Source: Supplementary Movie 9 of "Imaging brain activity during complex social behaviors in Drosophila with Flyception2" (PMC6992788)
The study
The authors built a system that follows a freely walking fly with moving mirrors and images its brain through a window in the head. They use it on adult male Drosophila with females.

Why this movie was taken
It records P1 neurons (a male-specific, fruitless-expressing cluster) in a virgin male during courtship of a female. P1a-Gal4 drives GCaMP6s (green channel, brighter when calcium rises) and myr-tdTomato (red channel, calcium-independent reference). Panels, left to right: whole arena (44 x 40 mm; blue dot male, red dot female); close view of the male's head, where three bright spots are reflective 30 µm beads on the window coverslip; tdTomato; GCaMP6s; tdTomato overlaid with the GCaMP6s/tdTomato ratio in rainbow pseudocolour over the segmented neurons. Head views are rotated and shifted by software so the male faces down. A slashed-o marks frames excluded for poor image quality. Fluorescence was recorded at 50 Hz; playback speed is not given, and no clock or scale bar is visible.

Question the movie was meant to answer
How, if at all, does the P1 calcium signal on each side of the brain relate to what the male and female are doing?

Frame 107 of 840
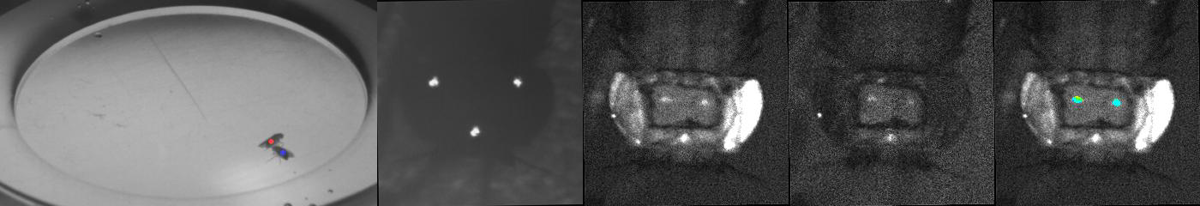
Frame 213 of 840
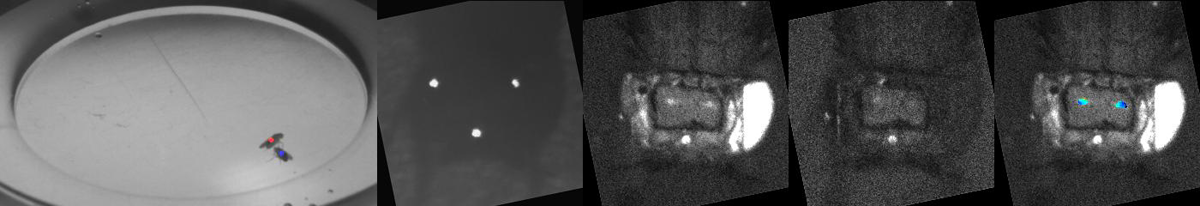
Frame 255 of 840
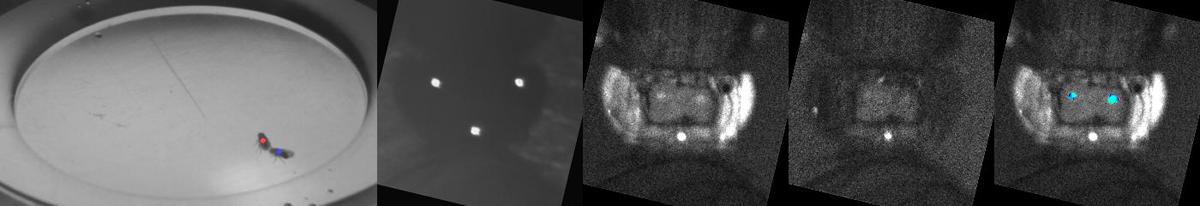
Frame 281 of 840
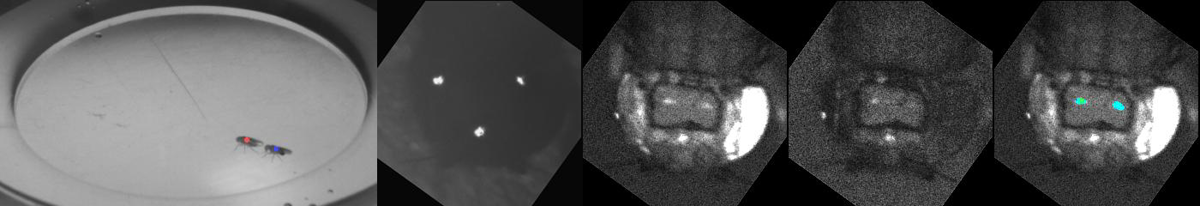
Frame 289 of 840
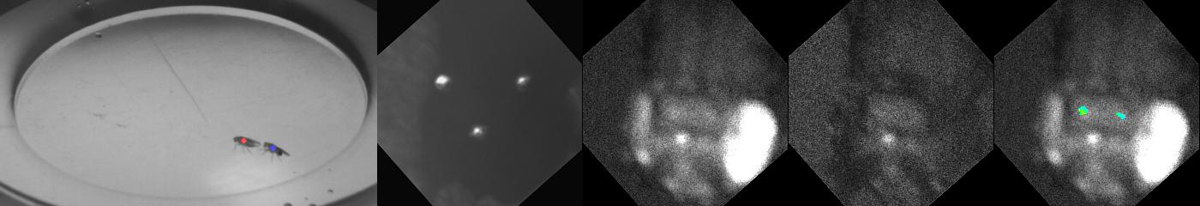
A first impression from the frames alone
The two hemispheres diverge with no visible change in behaviour. After the shared rise, the stronger hemisphere regains a very high ratio near frame 144 while the other is falling from its moderate level. The stronger side is lower at 168 and higher again at 192 before settling. The tdTomato spots are sharp and both flies nearly still, so gross motion or defocus is an unlikely cause. The common decline suggests shared input. The extra one-sided fluctuation may reflect a one-sided foreleg touch, her bearing in one eye, or local recurrent activity in P1 circuits; these are guesses. Most accounts treat P1 as a single state variable, so independent dynamics on the two sides would matter.

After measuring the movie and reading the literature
Two brain sides fade together; split is unproven
In one courting male fly, courtship neurons on both sides of the brain fade after he folds his wing and pulls back from the female, one side staying stronger as the paper already shows, while a brief extra one-sided wobble is too small and too isolated to call real or noise.

The deciding test comes first, and it is not available: GFP males that are both still and as dim as this male. Without it the claimed split of the two P1 clusters can be neither accepted nor dismissed. It is one event in one fly.

What is seen: the fly's right cluster (image left) is stronger, 0.79 against 0.51 at frames 119-129, and both sides fall to 0.53 and 0.33 by frame 213. The strong side has a shoulder near 144 while the weak side dips. The reported low at 168 and rebound at 192 are absent; the strong side falls steadily.

The left-right difference grows by 0.112 +- 0.046 from 125 to 144, in a window chosen after looking. I first judged this within the GFP control range, because GFP windows that include head movement reach it in about a tenth of cases. That comparison was too lenient: the head is still here. Among still GFP windows 0 of 71 reach it, and in still windows elsewhere in this movie 1 of 116 do. Both results go against noise. Against the claim: GFP males are about 1.6 times brighter and so quieter, the windows overlap, and in proportional terms about one in ten still windows of this movie match it. Noise remains the likelier reading, but less securely than I first wrote.

'No visible change in behaviour' fails at the start. At 99-105 the wing is out and the head on the female; by about 115 the wing is folded and the head withdrawn. A shared decline follows. That loss of contact or the end of song causes it is inference. Bearing and distance are steady in Fig. 2b; foreleg touch cannot be tested.

A single shared signal with unequal gain fits this window (smoothed correlation 0.90) but not the whole movie: at the second rise the weak side peaks first, as the published traces also show. So side-specific timing exists in the paper's own plot, though I did not test that second event for pose or focus artefacts.

The source paper plots both hemispheres of what appears to be this recording and says one side can be stronger. Its Fig. 3b shows a larger left-right divergence in mAL neurons. Only the brief wobble at 144 is left as new. In Movie 11 the opposite side has a second bump, but the head moves there, so it is a lead and not a repeat.

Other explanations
(a) Genuine brief independent P1 fluctuation, about 25%. For: opposite signs on the two sides, rare in still windows, side-specific timing at the second rise. Against: 2.4 SE, chosen post hoc, no 192 rebound, no clean repeat.
(b) Small roll, focus or red/green misregistration, about 10% as the main cause. For: pose and focus jump between 97 and 125; weak-side channel offset drifts from -0.1 to -1.2 px between 119 and 173. Against: bead positions move under 1 px over 125-191, image correlation 0.971.
Causes suggested by the first reader: foreleg touch cannot be tested at this resolution; a change of her bearing is unlikely, since Fig. 2b shows angle near +15 degrees and distance near 3 mm over 2.4-4.2 s. Bleaching is rejected as the ratio rises again later.

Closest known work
PMC6992788 (opened) is nearest: same recording, both P1 sides plotted, asymmetry stated, and a larger mAL divergence plotted in Fig. 3b. Left as new: only the unproven 0.4 s divergence at frame 144. PMC4695383 (opened by keyword): contact pheromone pathways to P1; passages found report no left-right difference. PMC11604218 (opened by keyword): Hr38 in left and right P1a of one male; no asymmetry claim in the passages. PMC4749567 (abstract only): P1 as a persistent internal state.

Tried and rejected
Rejected my own first conclusion (no bigger than GFP control): it pooled windows where the head moved; still windows gave 0 of 71. Overlay colours: noisy, with gradients across each spot. Unsubtracted G/T: same common decline. First-pass noise figures were inflated by near-zero denominators, redone in a check. Positive check: the measurement shows the large courtship rise in Movies 9 and 11 and none like it in GFP or solitary movies. Not possible here: brightness-matched still GFP, leg tracking, raw frames (every second frame decoded). Still windows in Movies 8 and 11 were too few (4 each).

